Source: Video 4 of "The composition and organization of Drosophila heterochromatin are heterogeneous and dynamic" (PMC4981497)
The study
The authors look for proteins that bind HP1a, a protein that marks heterochromatin, or that regulate it, in cultured Drosophila cells. They tag candidates with fluorescent proteins and image where they are relative to HP1a.

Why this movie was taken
It is one of a set of live time-lapse movies, each following one tagged candidate through the cell cycle. Here the candidate is Oddjob (Odj, CG7357), tagged with GFP (green); HP1a is tagged with mCherry (red) and marks the heterochromatin domain. The cells are Drosophila tissue culture cells, most likely S2 (the caption does not name the line). No drug or other treatment is mentioned. Layout: top left, red channel (label W=594); top right, green channel (W=523); bottom right, merge of the two; bottom left, empty except for the scale bar. 49 frames; the printed clock runs from 0 to 16 h, so about 20 min per frame. Scale bar 5 µm. The authors use mitosis to tell G2 (before) from G1 (after). The protein names come from the caption; they are not printed in the frames.

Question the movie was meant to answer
Where is Odj relative to HP1a, and does this change or stay the same over the cell cycle?

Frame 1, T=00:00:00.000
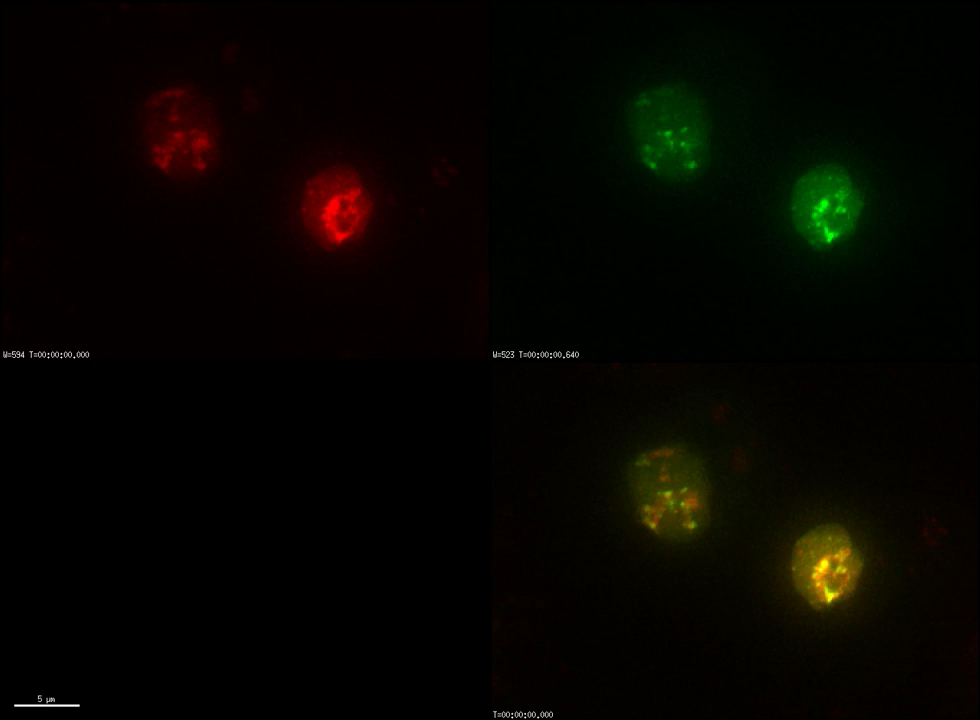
Two Drosophila cells are in interphase, with HP1a and Odj both confined to intact nuclei and no condensed chromosomes in sight. HP1a is known to bind histone H3 methylated at lysine 9, to dimerize, and to recruit partner proteins. In this way it helps gather the repeat-rich DNA around centromeres into a heterochromatin domain. Odj is a zinc-finger protein, so it may recognise particular DNA sequences there as well as contacting HP1a. The movie asks whether Odj keeps its place within this domain through G2, mitosis and G1.

At the start, Odj concentrates in small foci within or beside HP1a-rich chromatin, over a weaker nucleoplasmic pool. It does not fill the domain evenly: in the larger, dimmer nucleus, some HP1a patches carry little Odj and some Odj foci sit at patch edges. This suggests that Odj favours subregions of heterochromatin, although the 0.64 s gap between channels or differences in depth could add small offsets. The smaller, brighter nucleus packs HP1a into one compact domain around a poorly labelled hollow, possibly the nucleolus, while its neighbour's heterochromatin is split into several patches. The brightness difference probably reflects transgene expression. Neither cell can be assigned to G1 or G2 until one divides.

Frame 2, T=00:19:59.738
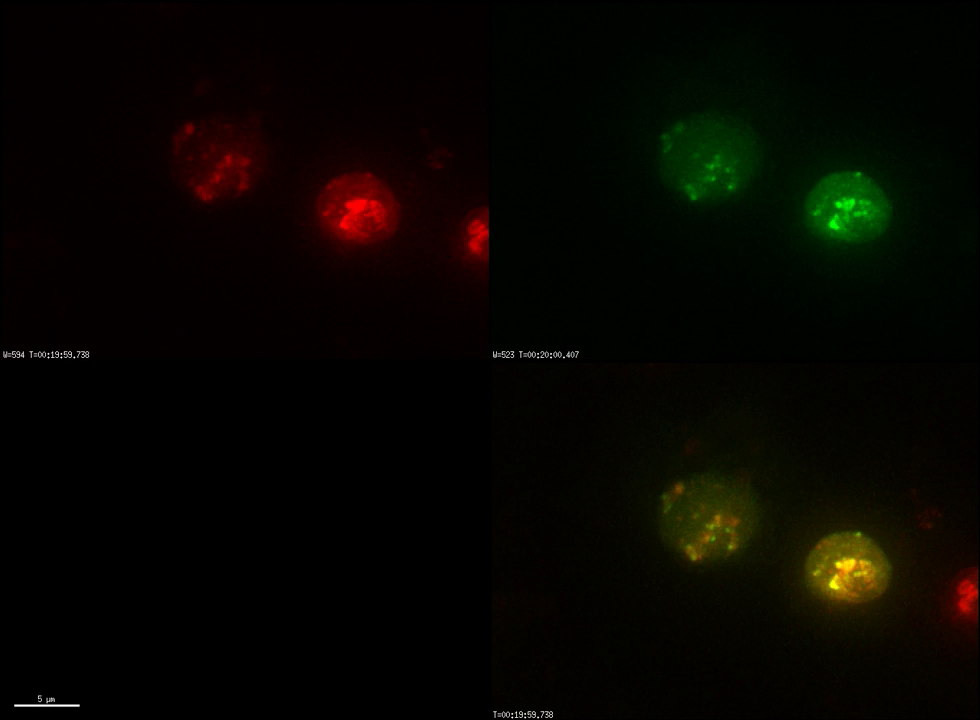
Both nuclei stay in interphase, and Odj keeps its bias toward HP1a heterochromatin while the domains shift in arrangement. In the brighter nucleus, the HP1a ring around the hollow now looks like a more filled, broader mass, with the strongest Odj foci still inside it. The nucleus has also moved and changed outline, so it has probably rolled to show the domain from another angle, though real chromatin movement could contribute. One small Odj focus at this nucleus's edge, away from the main domain, carries little HP1a, which again suggests that the two proteins do not share every site.

The dimmer nucleus looks rounder and keeps scattered HP1a patches with Odj foci within or beside them. A third cell entering the field has strong HP1a patches but no detectable tagged Odj, probably because it lacks that transgene. It serves as a useful control: HP1a-mCherry signal is not leaking into the Odj channel. Untagged Odj could still be present there.

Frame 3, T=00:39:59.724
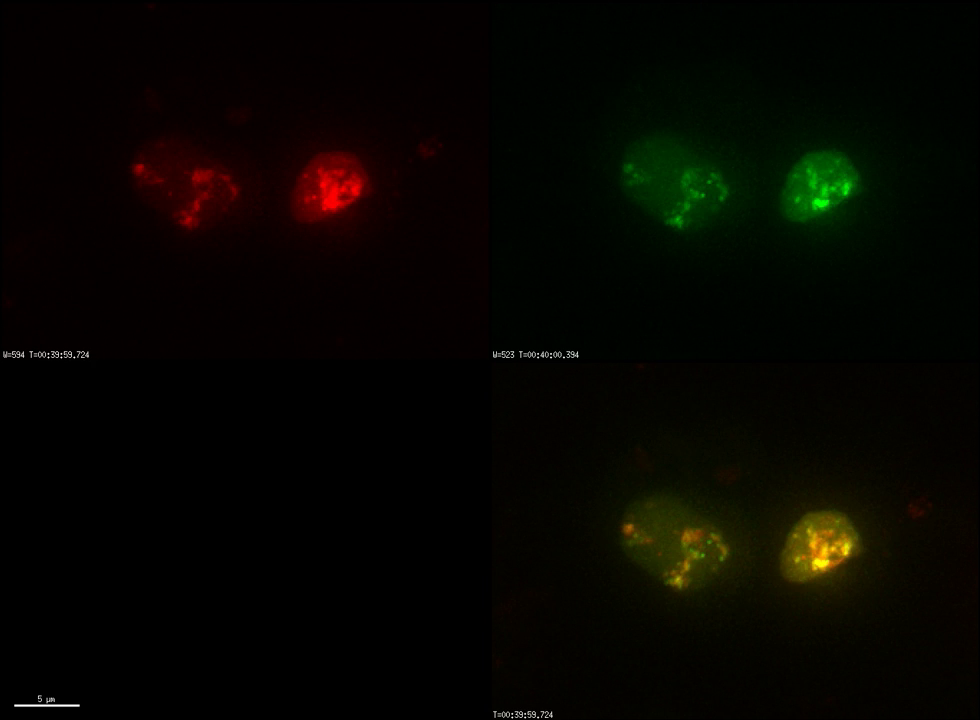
Both cells remain in interphase: each still holds its diffuse Odj and HP1a inside a sharply bounded nucleus, so the nuclear barrier is probably intact. The nuclei have changed outline, however, and their heterochromatin has a new arrangement. The dimmer nucleus is now elongated, with one HP1a patch at its far end and the rest forming a chain and loop toward its neighbour. Rolling of the cell, or cytoskeletal forces on the nucleus, could explain this without any cell-cycle change.

The more open view strengthens the case for subregions. HP1a dominates one side of the loop, while several discrete Odj foci lie along its other side or just inside it with little HP1a. Odj may therefore bind particular repeats, with HP1a contact only part of its targeting. In the brighter nucleus, the strongest Odj foci stay within the HP1a mass, but the isolated edge focus is no longer evident, perhaps having turned out of focus.

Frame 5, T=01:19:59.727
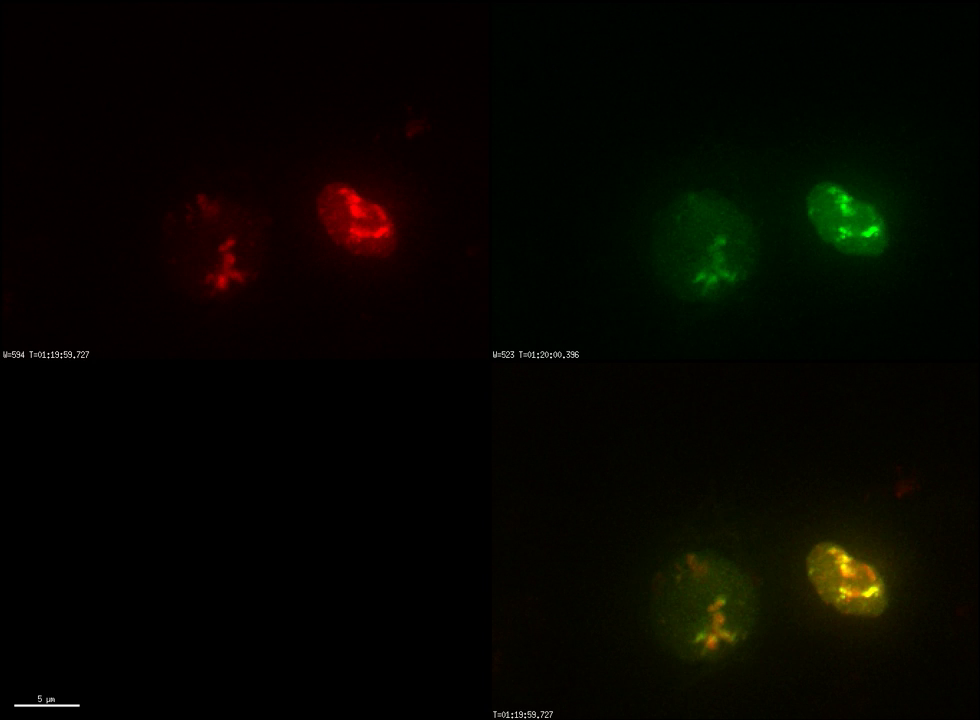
The dimmer cell is probably in late interphase, perhaps nearing mitosis, with Odj still on its heterochromatin. At 1 h that heterochromatin was scattered as small dots and patches. Within the next 20 min the largest part has become thicker, rod-like segments splayed into a branched cluster, which could be early condensation of pericentromeric DNA or a new view of the same domain. The nucleus has become rounder, and its projected area is now about 50 µm², against roughly 35 to 40 at the start, as expected if it is swelling toward division. Its edge looks softer, but the diffuse Odj is still about three times stronger inside the nucleus than just outside. The envelope therefore still holds the free pool, and defocus is the simpler reason for the soft edge. If division follows, this cell is in G2.

Odj has not been stripped from chromatin: it lines these rods and reaches beyond HP1a along some outer branches, while a separate HP1a patch opposite carries little Odj. The subregional preference therefore holds at this stage.

The brighter cell keeps a sharply bounded nucleus, so it remains in interphase. Its HP1a again curves around a hollow, with the strongest Odj on parts of that band and other stretches mostly HP1a.

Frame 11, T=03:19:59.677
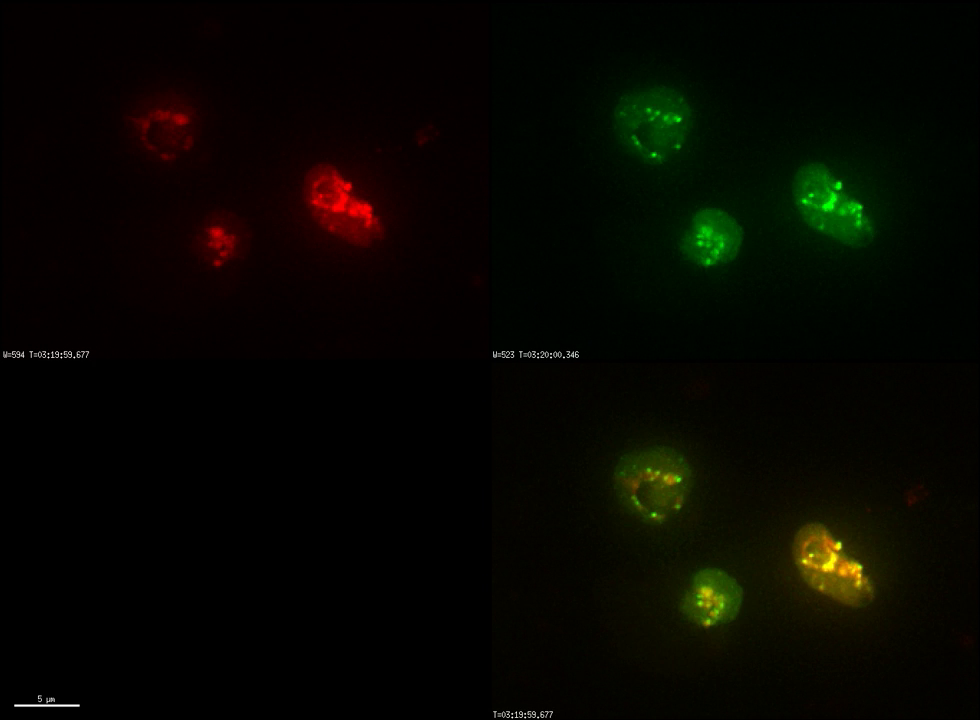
The dimmer cell has divided, so it was in G2 and its daughters are now in early G1. At 2 h it was entering mitosis: HP1a and Odj still marked a thin bar of chromatin and a few foci, while the diffuse pool was beginning to spread into the cytoplasm. Fly mitosis is semi-closed, and in S2 cells the envelope first opens by fenestration at the poles (PMC6003134), which would release the pool this way. By 2 h 20 min both proteins fill the whole rounded cell, about 12 µm across. Only faint specks, mainly of Odj, stand out near one side, so nearly all of both proteins has left visible chromatin, though a small bound remnant is possible. In mammals, Aurora B phosphorylation of histone H3 serine 10 helps eject HP1 (PMC12528258), and phosphorylation of zinc-finger linkers releases C2H2 proteins (PMC4359306); similar steps could act here.

By 2 h 40 min, HP1a on the chromatin mass of each daughter is about 2.2 times its surroundings, but Odj only about 1.25 times, so HP1a returns first. By 3 h both are concentrated in small nuclei, and by 3 h 20 min the nuclei have expanded and Odj forms sharp foci within or beside HP1a. HP1a may therefore help recruit Odj, but slower nuclear import could also explain the lag. The brighter cell remains in interphase.

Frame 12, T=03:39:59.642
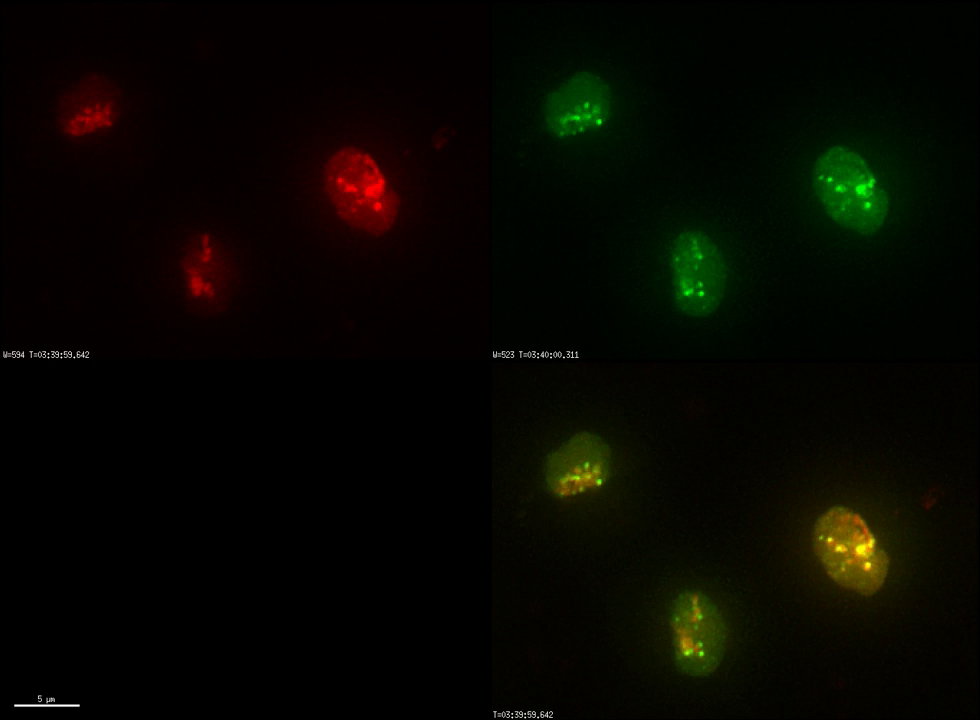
Both daughters keep the restored pattern as they go further into G1, so Odj's place within heterochromatin, regained after mitosis, is being held while the nuclei move and reshape. They have separated from roughly 10 to 16 µm apart, probably by crawling or drifting after division. The lower daughter's nucleus has lengthened, and its compact HP1a cluster now appears as two groups along one side. Continued nuclear expansion and chromatin decondensation could spread it this way, though a new viewing angle could contribute. The sister's HP1a, previously around a hollow, is now gathered at one side of a smaller-looking nuclear outline; a rolled nucleus explains this more simply than rapid remodelling.

In both daughters, Odj forms sharp foci within HP1a and at its borders, and a few in the lower daughter carry little HP1a. The subregional preference therefore survives these rearrangements.

The brighter interphase cell shows the same split: its strongest Odj foci coincide with HP1a, while an HP1a arc along the nuclear edge carries little Odj.

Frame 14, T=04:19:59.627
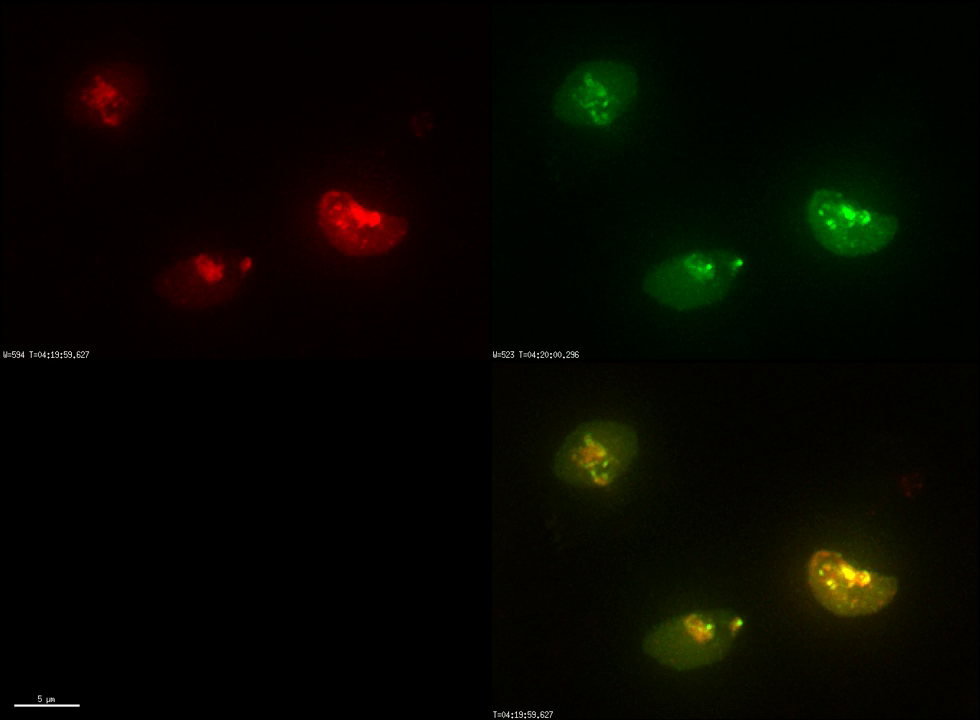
Both daughters keep Odj in subregions of the HP1a domain as G1 continues, even while their nuclei grow or reshape. The upper daughter's nucleus widens from about 5 to 6 µm across, probably through protein import and chromatin decompaction, although flattening would look similar. Its heterochromatin now lies more centrally, with an HP1a-rich core and Odj foci mainly along the core's edges and an adjoining branch.

The lower daughter changes mostly in the last 20 min. Its nucleus draws out toward one tapered end, where a small heterochromatin patch separates from the main cluster. Odj lies at the outer side of this patch and HP1a just inside, so the two proteins stay adjacent without coinciding. Cytoskeletal force on envelope-tethered heterochromatin could draw out this tip, but rotation could also reveal it.

The brighter interphase nucleus becomes deeply indented, probably pressed by a cytoplasmic structure or the cytoskeleton. Its main HP1a–Odj mass stays beside the indentation, suggesting that reshaping the nucleus does not disrupt their association.

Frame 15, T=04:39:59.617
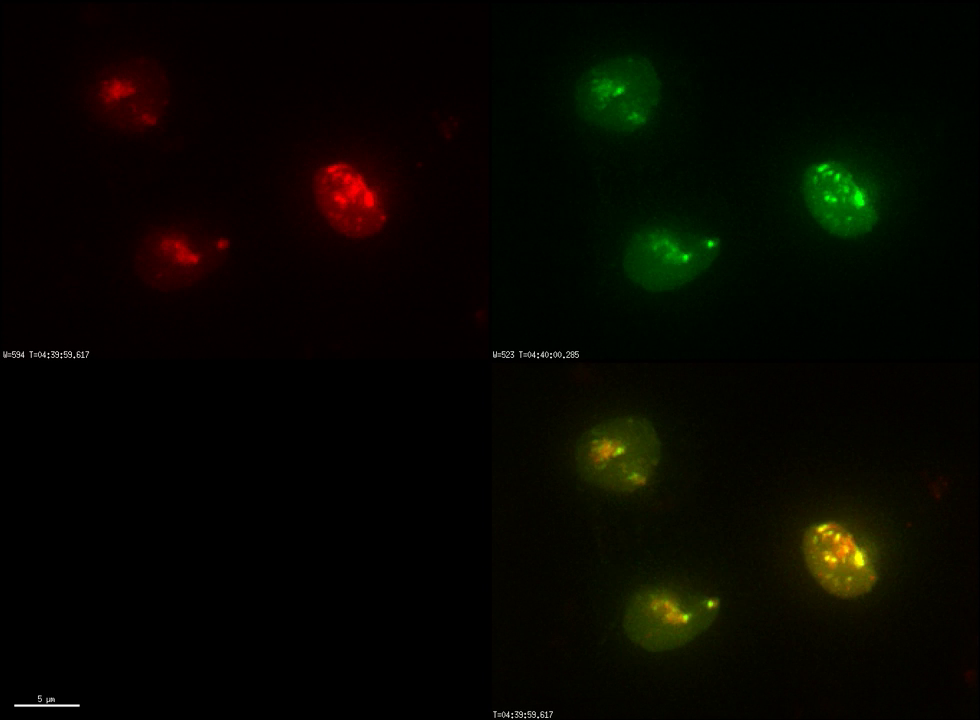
Odj holds its subregional place within heterochromatin as all three nuclei reshape again. The brighter interphase nucleus has lost its deep indentation and is a smooth oval, so the dent was either elastic, springing back once the force eased, or has rolled out of view. Its compact HP1a–Odj mass now looks spread out, with Odj foci strung around an HP1a-rich, Odj-poor core and one large shared focus still at the nuclear edge.

In the upper daughter, the smaller heterochromatin group now lies well apart from the main cluster, near the opposite nuclear edge. Each group keeps both proteins, as expected if Odj binds sites within each block of pericentromeric chromatin, though rotation could exaggerate the separation.

The lower daughter keeps its patch at the tapered tip, so that patch is a persistent feature. Odj there now overlaps HP1a more, with some HP1a on its outer side, so the inner–outer order I described earlier is not fixed and probably depended on viewing angle.

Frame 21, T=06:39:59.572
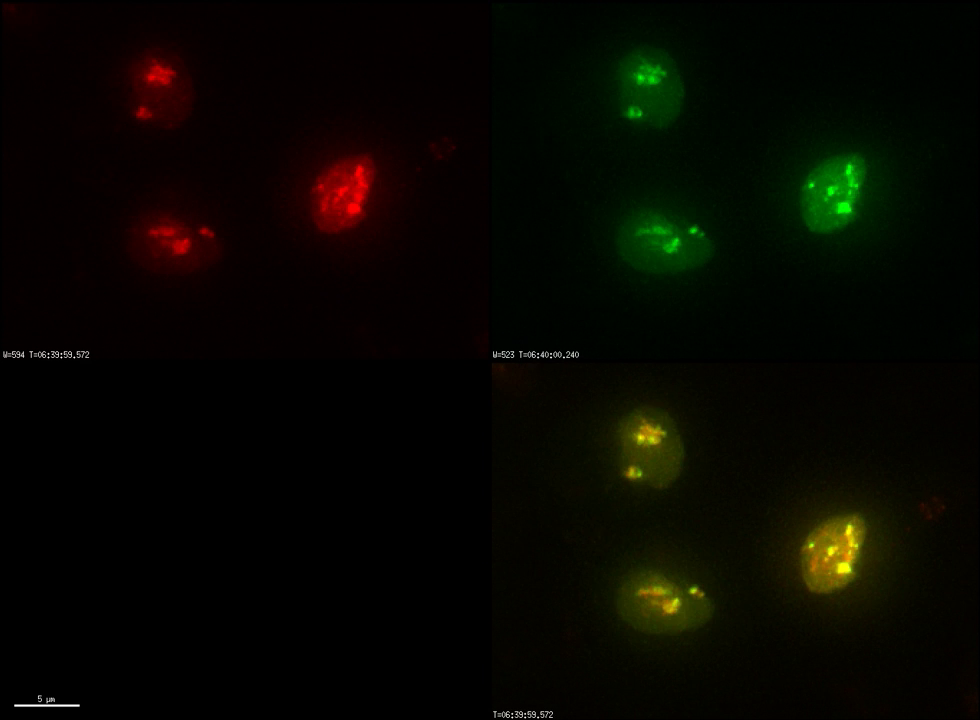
Odj spreads more evenly over the daughters' heterochromatin as G1 advances, so the foci of early G1 are giving way to broader overlap with HP1a. At 3 h 20 min to 4 h, Odj sat in sharp foci at HP1a borders and only about half of the HP1a-rich area carried strong Odj. Between 5 h 40 min and 6 h 40 min about 80% does, and the correlation between the two signals within heterochromatin has risen from about 0.5 to 0.75 in both daughters. The brighter interphase nucleus shows no such rise, so imaging drift is an unlikely cause, though more compact domains in projection could add to it. In other work on S2 cells, mutating a putative HP1a-binding motif in Odj turns a broad pattern into discrete foci (PMC7655104). HP1a contact may therefore be added during G1 to an earlier, more selective binding.

Both daughter nuclei also grew, from roughly 20 to about 30 µm² in projection, and have levelled off since about 5 h, as expected from protein import and chromatin decompaction after mitosis.

In the upper daughter, the main cluster and the smaller patch swing around together, 2 to 3.5 µm apart, without merging. They are probably separate blocks of pericentromeric chromatin. The lower daughter's outlying patch comes close to its main cluster at 5 h 40 min, then sits apart again. The brighter nucleus reshuffles most, yet keeps a large shared focus.

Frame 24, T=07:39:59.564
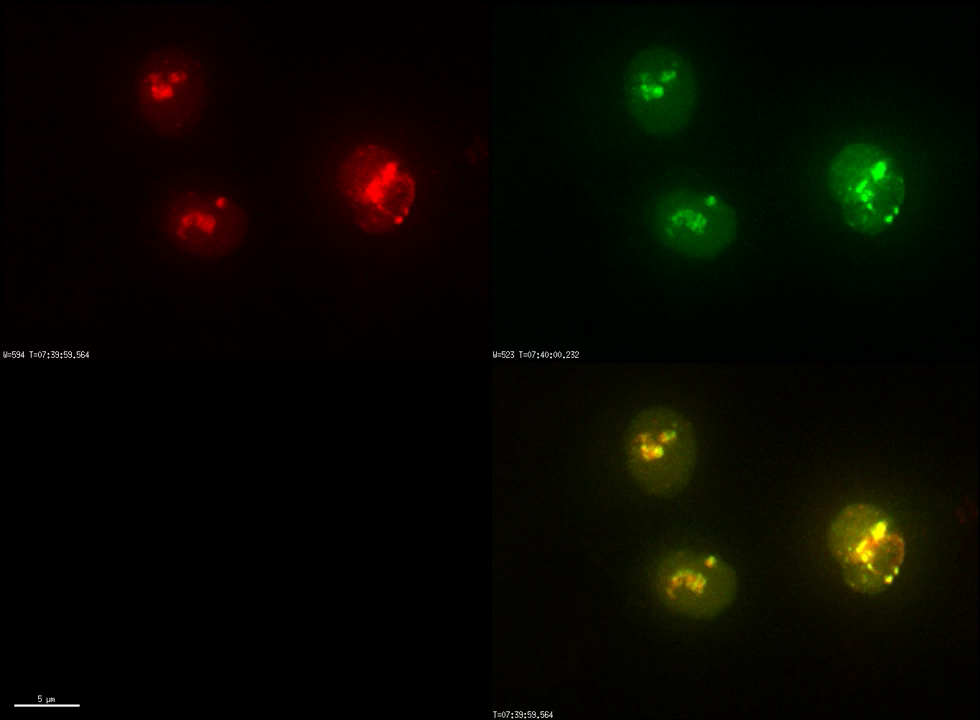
Odj now largely coincides with HP1a in the daughters about five hours after division, whereas the brighter interphase nucleus still shows a clear split between them. Within the last 20 min this nucleus's scattered foci give way to a thick band carrying both proteins, beside a hollow about 3 µm wide. HP1a continues as a thin rim around this hollow, while Odj is strong only on the band and in a few foci at the nuclear edge. The hollow is probably the nucleolus, which pericentromeric heterochromatin commonly borders in fly cells, although a fold in the nucleus could look similar. Its sudden return favours rotation over new assembly.

In the upper daughter, the two heterochromatin groups appear as one cluster at 7 h 20 min, then as neighbours about 1.5 µm apart, each with both proteins nearly superimposed. They may have overlapped in projection or begun to associate, so my earlier idea that they are separate blocks is weaker. The lower daughter keeps its patch at the nuclear edge, with both proteins, which fits envelope tethering.

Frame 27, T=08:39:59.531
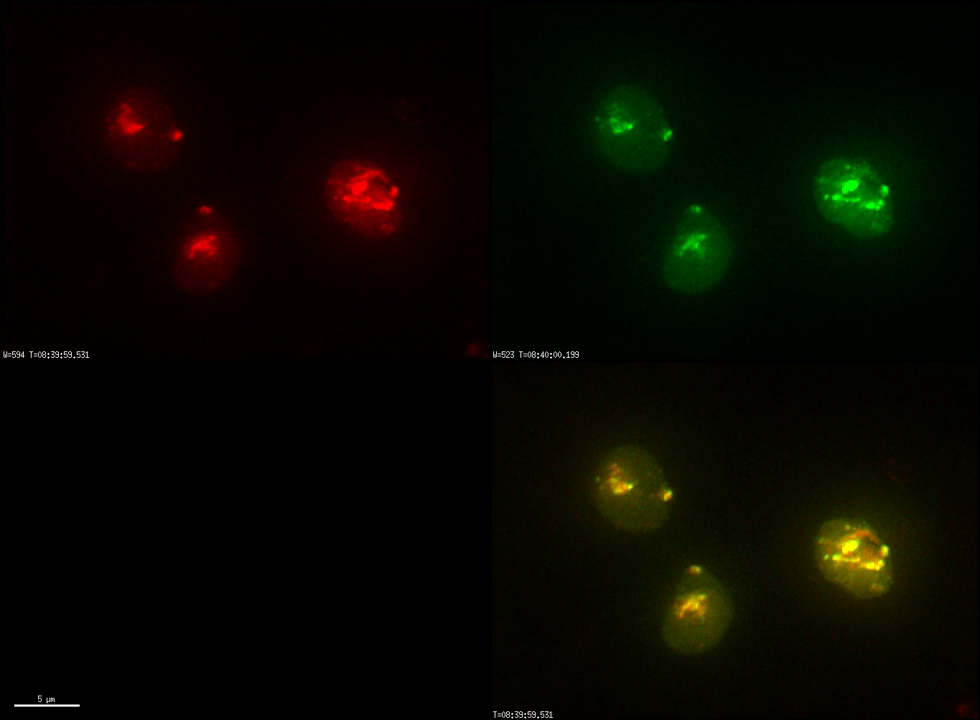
Odj overlaps HP1a closely in both daughters about six hours after division, while their outlying blocks move away from the main clusters. In the upper daughter, the separation grows from about 1.5 to nearly 4 µm, mostly in the first 40 minutes, leaving the small block at the nuclear edge. This argues against my suggestion that the two groups were beginning to associate, although rotation could account for much of the apparent distance. The lower daughter's patch meets its main cluster at 8 h, then reappears at a tapered nuclear tip, as it did earlier. That recurrence fits envelope tethering with some force drawing the tip out. Both blocks carry both proteins, and may be the same chromosomal region inherited by each sister.

The brighter interphase nucleus loses its hollow, then shows one again: HP1a arcs along one side with little Odj, while Odj-rich bars and a large shared focus border the other. The broad overlap in the daughters is therefore not simply how this microscope renders every nucleus.

